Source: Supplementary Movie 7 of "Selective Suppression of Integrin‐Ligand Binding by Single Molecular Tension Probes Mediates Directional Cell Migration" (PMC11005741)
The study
The authors plate mouse embryonic fibroblasts (MEFs) on fibronectin-coated glass carrying molecular tension probes. Each probe presents an RGDfK peptide that binds integrin αvβ3 and ruptures above a set force (12, 56 or 198 pN). They test how this force limit relates to adhesion, signalling and migration.

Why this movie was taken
It follows the small GTPase Cdc42 in cells confined to 20 µm wide fibronectin stripes bearing the probes; the surface outside the stripes repels cells. MEFs express the Raichu-Cdc42 FRET sensor. Colour shows Cdc42 activation, from purple (low) to yellow (high); the colour bar reads Min to Max. Six panels: left column Control, right column + PF573228 (10 µM, an inhibitor of FAK phosphorylation at Tyr397); rows from top to bottom 12, 56 and 198 pN. One image every 10 min for 12 h (clock 0 to 720 min). Scale bars 50 µm.

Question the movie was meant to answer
Where in the cell is Cdc42 active over time, how do that position and the cell itself change, and do these differ between probe strengths or with the inhibitor?

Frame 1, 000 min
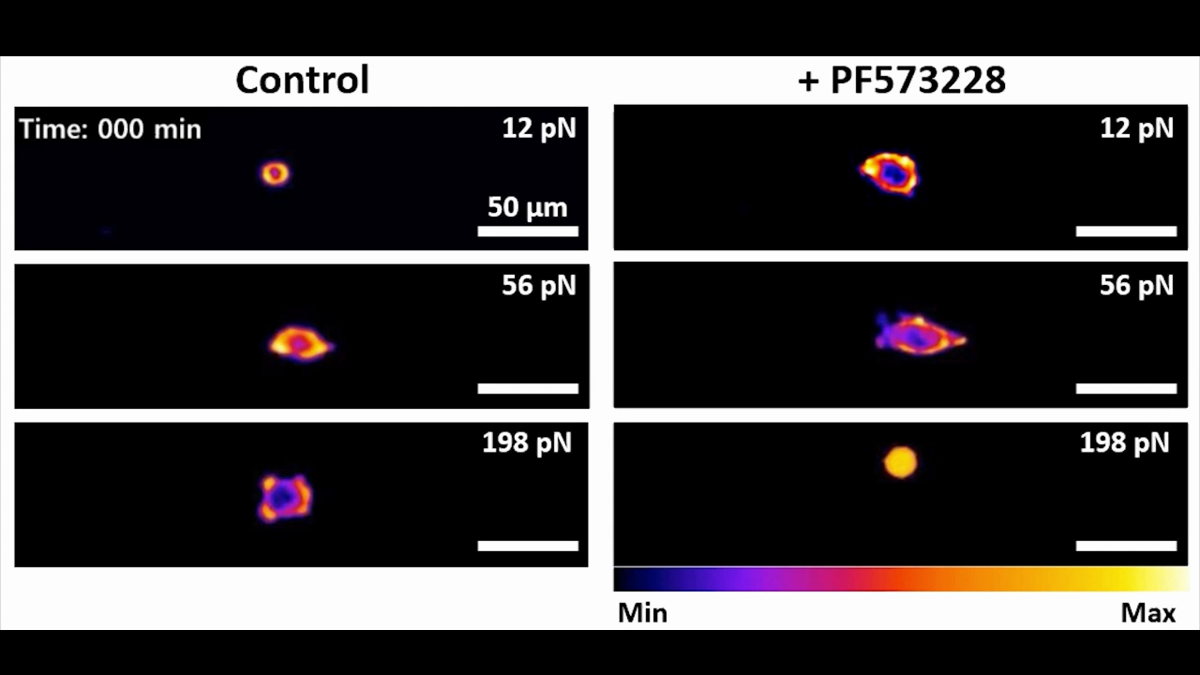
Each fibroblast pulls on its substrate through integrin αvβ3, which grips the RGD peptide while actomyosin loads the bond; a 12 pN probe ruptures early, whereas a 198 pN probe lets tension build. In fibroblasts generally, loaded integrins cluster into adhesions where FAK autophosphorylates at Tyr397 and recruits Src, which can feed exchange factors for Rho-family GTPases. Active Cdc42 drives actin protrusion and helps set the front-rear axis. The stripe reduces that choice to two directions, so the experiment asks whether bond strength, acting through FAK, decides if Cdc42 settles at one end.

The cells seem to be at different stages of attachment and spreading, and none has a clear single front. Among controls, the 12 pN cell is still round, about 14 µm across, with Cdc42 activity in a rim. The 56 pN cell has begun to elongate and is active toward both ends, while the 198 pN cell is squarish, with activity at its corners and along one end around a quiet centre, probably where new adhesions are forming. With inhibitor, the 12 and 56 pN cells have already spread with patchy active edges, but the 198 pN cell is a uniformly active sphere, probably not yet spread. With one cell per condition, these starting differences cannot yet be assigned to force or FAK.

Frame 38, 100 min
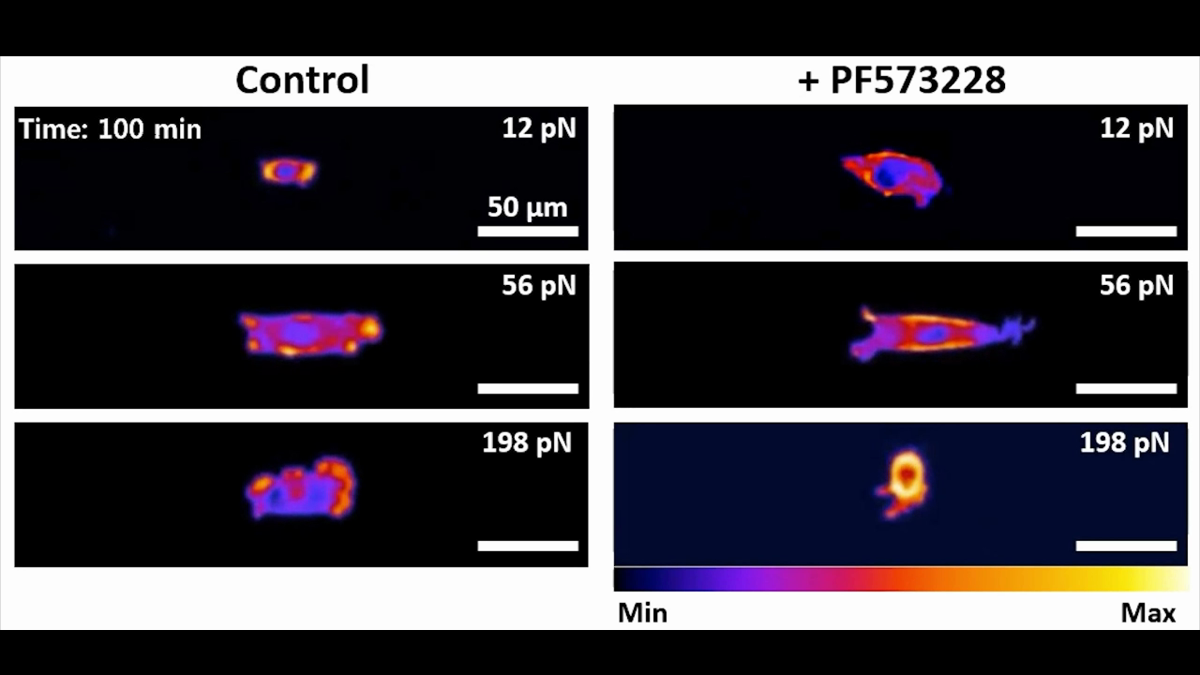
The controls spread along their stripes, and two of them begin to concentrate Cdc42 activity at an end. The 56 pN cell grows from about 33 to 70 µm; from 40 min one end holds a persistent active patch and advances, probably because new adhesions and Cdc42-driven actin assembly reinforce each other there. Smaller active spots at its other corners mean that polarity is not exclusive. The 198 pN cell passes through an active ring before activity splits between its ends, with a broad band along one. The 12 pN cell stays small, reaching only about 27 µm, with activity at both ends, as expected if weak bonds limit adhesion growth.

With FAK inhibited, the 56 pN cell still elongates to about 90 µm, so elongation does not require full FAK activity. Its activity lies along the sides and, at 20-80 min, in a bright spot at the corners of one end, while the opposite end, which extends furthest, is ragged and low from 60 min. The 12 pN cell's active edge keeps shifting. The 198 pN cell remains a sphere until about 60 min, then sends a process across the stripe axis and its body begins to follow. It probably landed beside the adhesive stripe, so its late start need not reflect FAK. Its raised background at 100 min makes its activity level unreliable.

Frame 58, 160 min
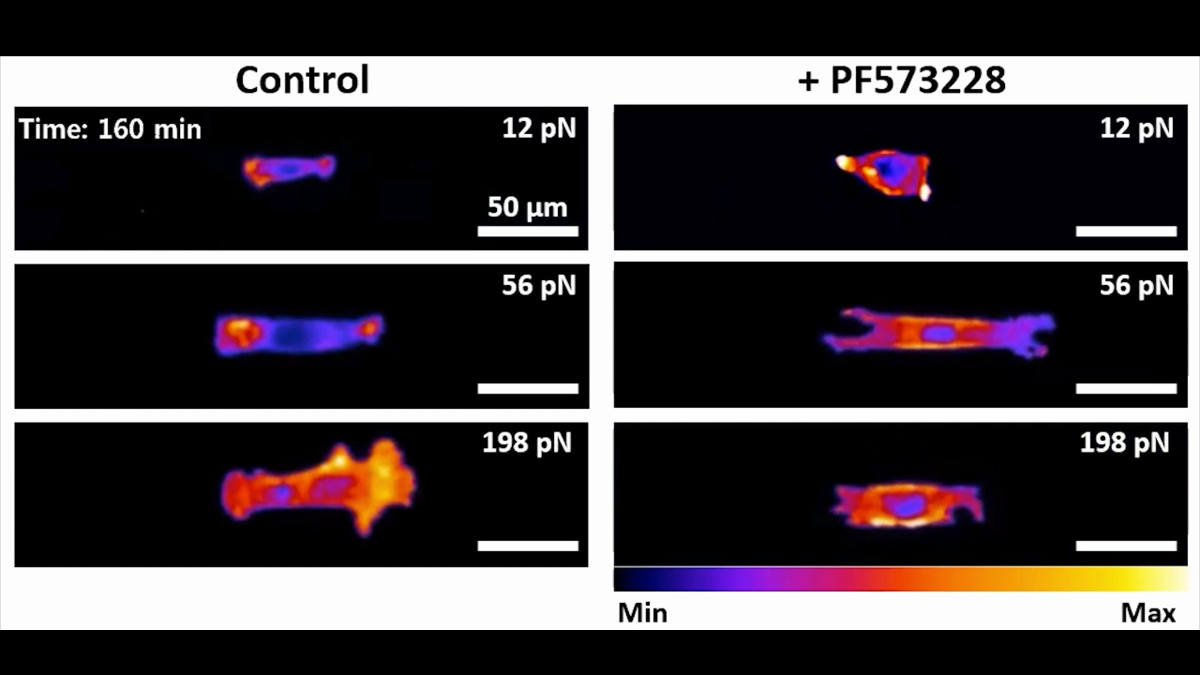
The control cells are still choosing a front, and the 56 pN cell reverses its choice. Its Cdc42 activity narrows to the previously favoured tip by 120 min, occupies both ends at 140 min, then concentrates at the opposite end. The two ends probably compete for limiting exchange factors or adhesion signals, so the earlier patch was not a settled front. The 12 pN cell stretches to about 45 µm, and one end becomes more active. The 198 pN cell keeps its favoured end, which expands into a broad, highly active fan, as activity rises throughout the cell. The fan exceeds the stripe width, so its margins probably protrude beyond firm adhesion.

With FAK inhibited, the 198 pN cell completes a sideways shift of about 20 µm by 140 min and then elongates to about 74 µm within a band as wide as the stripe. That supports a landing beside the ligand, which probably explains its late start better than the drug does. Now that its background is dark, activity is readable along its sides. The 56 pN cell extends forked, low-activity ends around an active middle, while the 12 pN cell stays compact with shifting hotspots. Inhibition therefore permits elongation, but neither longer cell shows an active front.

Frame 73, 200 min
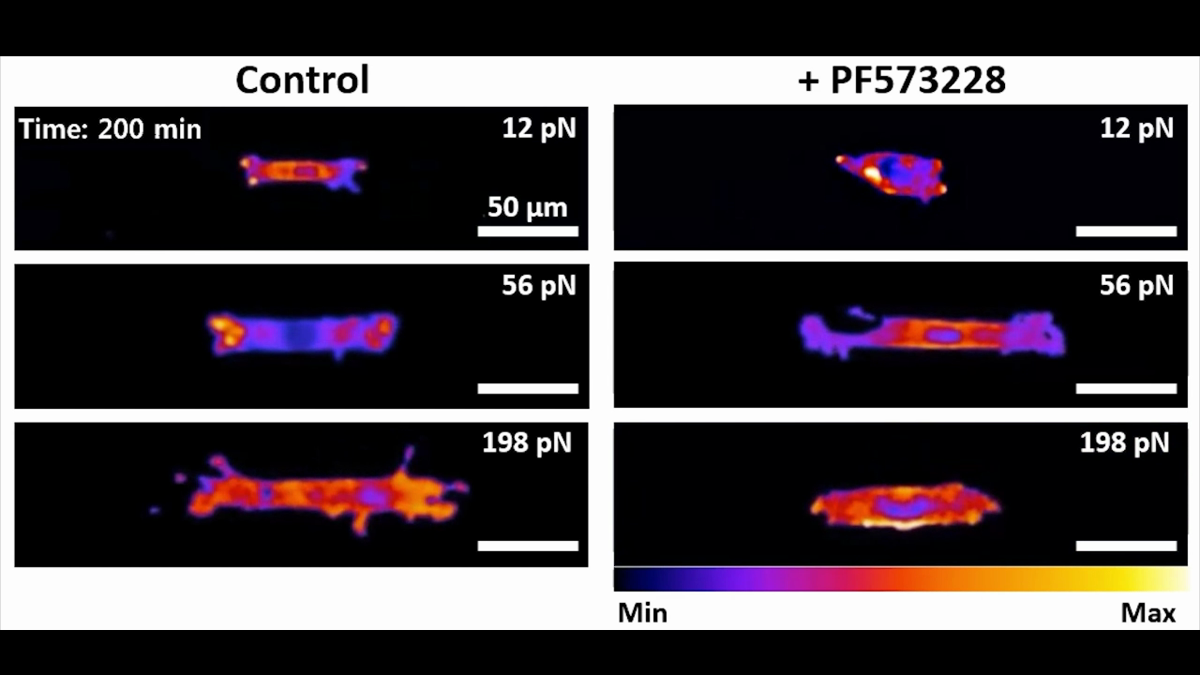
The control cells keep lengthening, but only the 56 pN cell holds its front. Its newly chosen end stays the strongest site of Cdc42 activity throughout; the opposite end goes quiet by 180 min, then partly reactivates, so the competition between ends is biased but unfinished. The 198 pN cell extends both ways, from about 96 to 138 µm, while its fan breaks into fingers and shrinks toward stripe width. That supports weak anchorage of the fan's margins beyond the stripe. Its activity peaks around 180 min, then becomes patchy, though still higher at the former fan. The 12 pN cell reaches about 62 µm; both its tips flash at 180 min, then activity moves into the cell body, leaving one forked end low, so its end signals were transient.

With FAK inhibited, the 56 pN cell reaches about 130 µm with low-activity ends, so it still elongates without an active front, probably driven by other GTPases such as Rac. The 198 pN cell reaches about 93 µm with its brightest activity along one side and, at 180 min, small active spots at its ends. The 12 pN cell remains compact.

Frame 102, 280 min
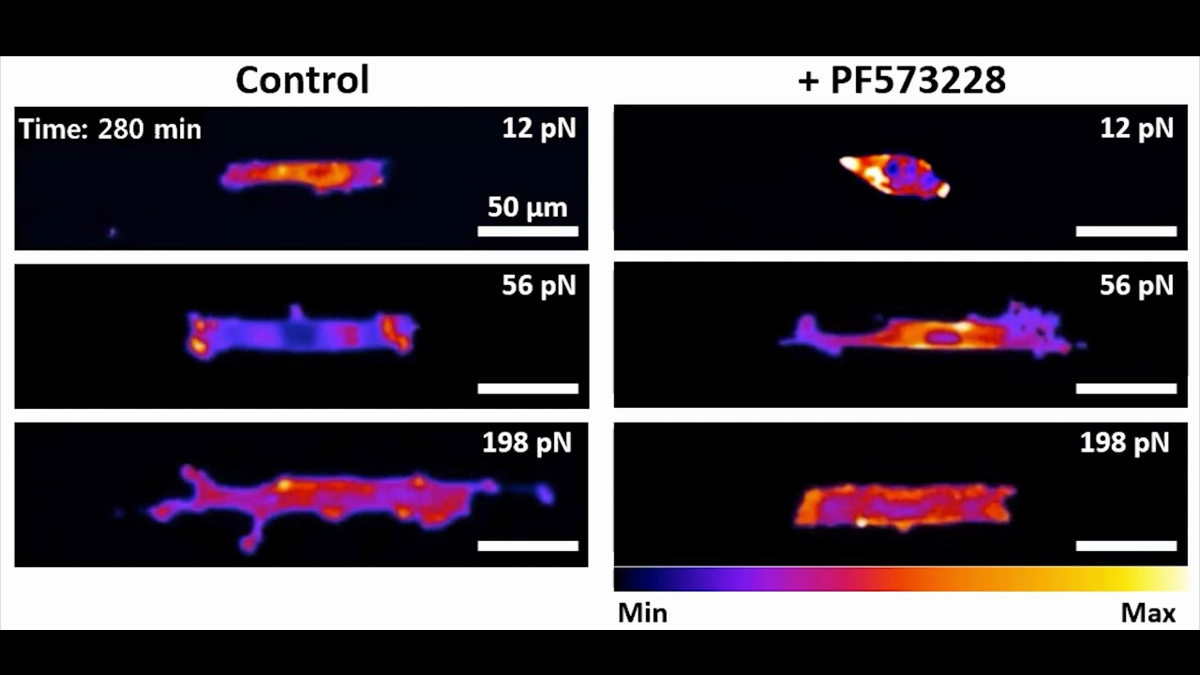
The 56 pN control cell is extending two competing fronts, so the end favoured at 200 min was another temporary choice. Cdc42 activity evens out between the ends by 220 min, favours the opposite end at 240-260 min, then occupies both again. Each end advances about 10 µm, bringing the cell to about 115 µm. Activity is strongest at the tips, so front signalling is localised before one front wins, probably because neither end's adhesions dominate. A faint active patch also appears beside the nucleus on one side by 280 min.

The 12 pN control cell reaches about 84 µm with activity in its body and lower ends. The 198 pN cell sends out long, thin processes; its activity stays high until 260 min, then drops throughout, too abruptly to separate from an intensity change.

With FAK inhibited, the 12 pN cell concentrates Cdc42 activity at its tips without lengthening, so active Cdc42 alone does not drive extension there. The 56 pN cell lengthens by about 20 µm although its ends remain low and one thins to a stalk, while the 198 pN cell fills its stripe, with a briefly more active end.

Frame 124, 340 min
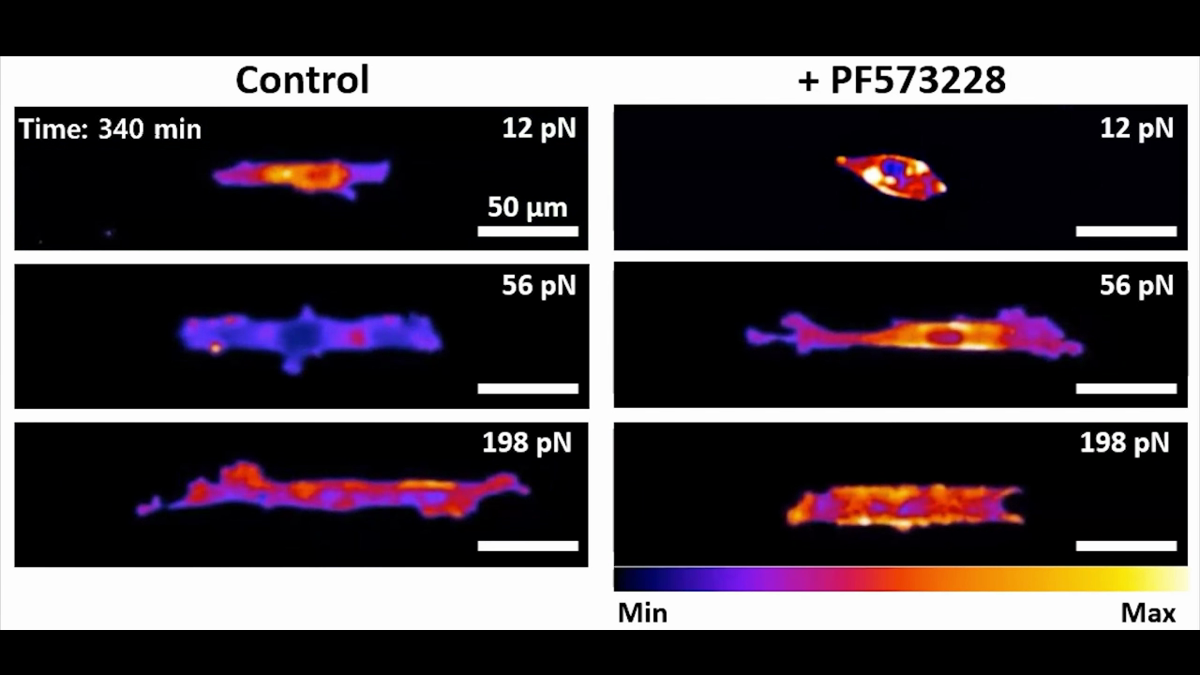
The 56 pN control cell lets its tip signal decay while still advancing, so elongation and local Cdc42 activity are only loosely coupled. One end loses most of its activity by 300 min yet gains about 12 µm over the interval. The opposite end stays active until 320 min but gains only about 3 µm, then keeps a single hotspot. Adhesions or actin networks built earlier, or Rac, probably sustain the advance. A small, low-activity protrusion also grows sideways beside the nucleus, probably without firm anchorage.

The 198 pN control cell extends and withdraws side processes within 20-40 min and ends slimmer, at about 195 µm. Its activity runs along its edges without a lasting front. The 12 pN control cell barely lengthens, and its activity stays central.

With FAK inhibited, the 56 pN cell extends a low-activity end to reach about 168 µm, again without tip activation. The 12 pN cell loses its tip bias, activity returning to its sides. The 198 pN cell's activity dips at 320 min, then recovers along both sides.

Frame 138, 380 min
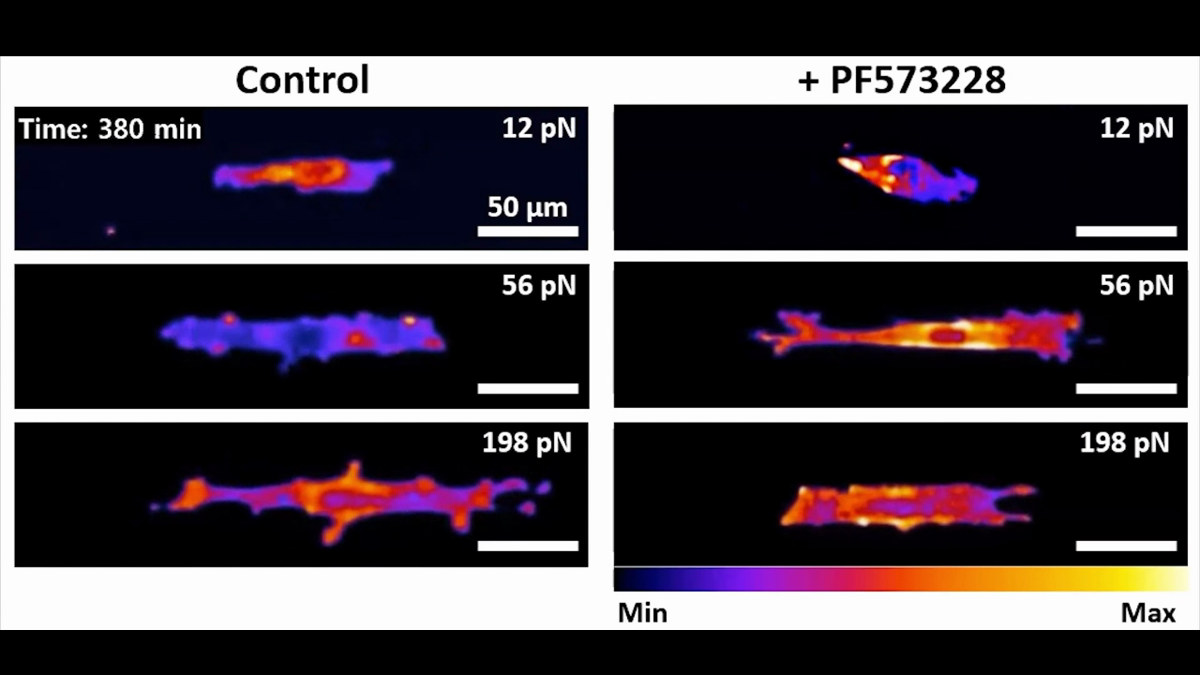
The 56 pN control cell keeps changing where it activates Cdc42, but it advances mainly elsewhere. Its hotspot leaves one end and appears at the opposite tip by 360 min, spreading to two corners there by 380 min. Yet the original end gains about 9 µm and the newly active one only about 2 µm. Cdc42 may prime protrusion before it happens, or other actin regulators may drive it. The patch beside the nucleus, on the side of the newly active tip, strengthens by 380 min. Its side protrusions shrink, supporting weak anchorage.

The 198 pN control cell activates Cdc42 around its middle and, by 380 min, sends active processes sideways from there, while one end breaks into faint fragments, probably thin or retracting processes. The 12 pN control cell barely changes.

With FAK inhibited, the 12 pN cell pushes one tip out by about 14 µm by 360 min, reaching about 70 µm, and that tip is highly active; its activity falls by 380 min with little further extension, while the other active tip stays put. The 56 pN cell's ends become more active without net lengthening, so low-activity ends are not a fixed consequence of inhibition. The 198 pN cell lengthens slightly, mostly at its forked, less active end.

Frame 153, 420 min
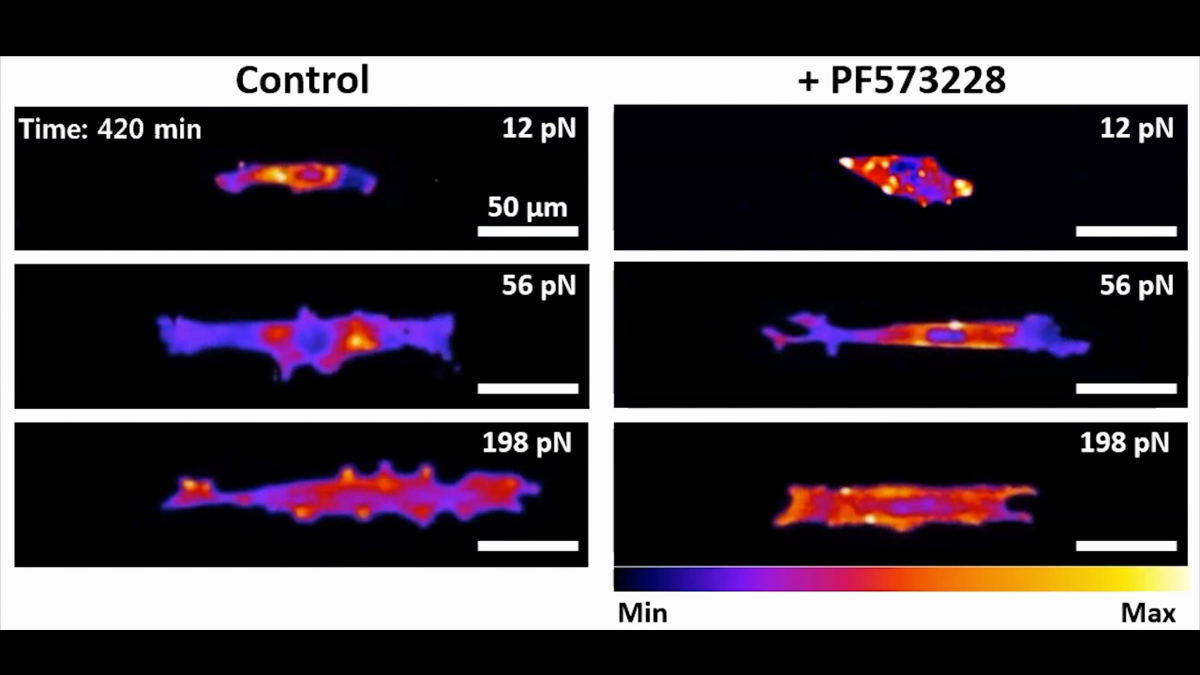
The 56 pN control cell's faint patch beside the nucleus becomes its main site of Cdc42 activity, and the nucleus begins to move that way. The tips that were active at 380 min fade and the opposite tip lights up briefly at 400 min; by 420 min both are low while strong activity flanks the nucleus, strongest where the patch was. The nucleus has held nearly still along the stripe until now and shifts about 6 µm toward that side. This may be Golgi membrane, which holds active Cdc42 (PMC5575334). In migrating RPE1 cells the Golgi lies ahead of the nucleus, although its position does not predict direction (PMC8963884). The cell reaches about 149 µm and regrows side protrusions.

The 198 pN control cell replaces its long side processes with short buds, many active at their tips, probably because nothing beyond the stripe anchors them. Its fragmented end fills into a lobe, and its mass now lies about 20 µm further toward that end than at 200 min, leaving the other end narrow. The 12 pN control cell retracts its low-activity end by about 9 µm.

With FAK inhibited, the 12 pN cell activates its second tip without extending. The 56 pN cell's ends fall low again at constant length, so their earlier rise was transient. The 198 pN cell remains active along its sides and both ends.

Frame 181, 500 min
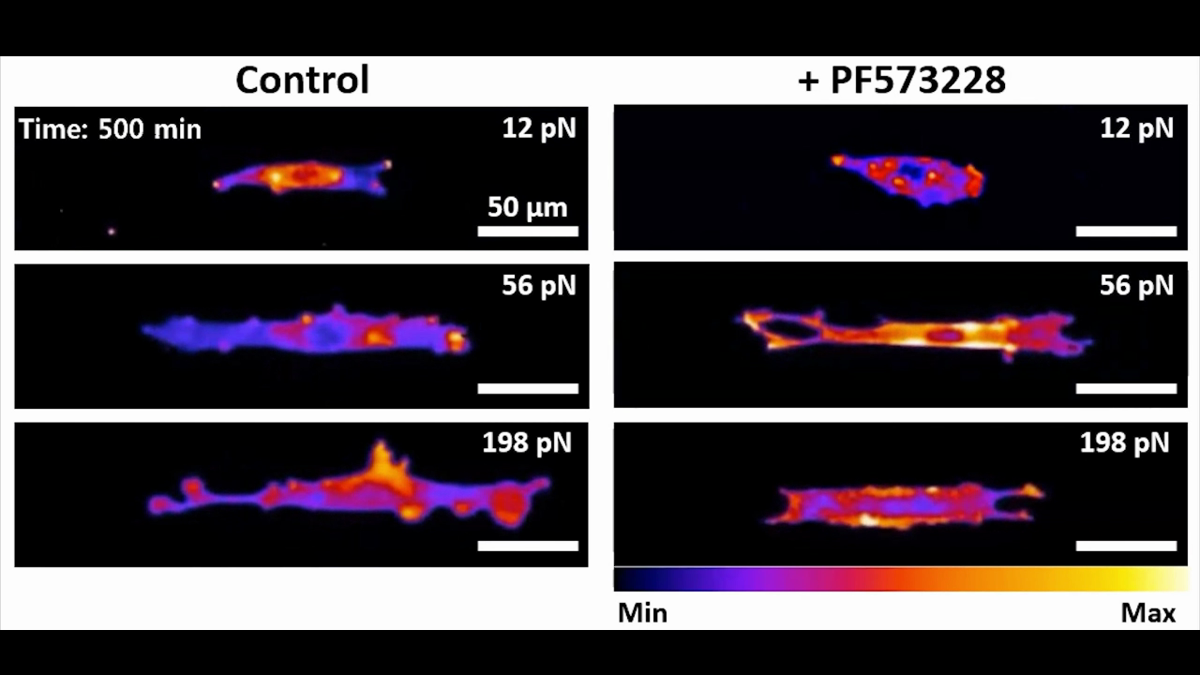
The 198 pN control cell activates Cdc42 before it protrudes, the clearest such sequence so far. Its side buds are gone by 440 min. An active band appears along one side at 460 min, pushes outward by 480 min and becomes a highly active spike about 20 µm long, fitting Cdc42-driven actin assembly. A bright spot near its narrow end fades meanwhile.

The 56 pN control cell carries its nucleus another 6 µm or so toward its stronger perinuclear activity, which stays ahead of the nucleus, so the body now has a direction although both ends still move. Both ends retract until 440 min, then extend past their earlier length to about 160 µm by 460 min, ragged and low in activity. The tip ahead of the nucleus lights up at 500 min, after extending, so tip Cdc42 did not start that advance at this sampling. A thin side process grows and is lost. The 12 pN control cell re-extends its low-activity end.

With FAK inhibited, the 56 pN cell's forked branches meet around a gap as activity rises along its body and branches, reaching about 177 µm. The 12 pN cell lengthens modestly while its hotspots fade; the 198 pN cell stays active along its sides.

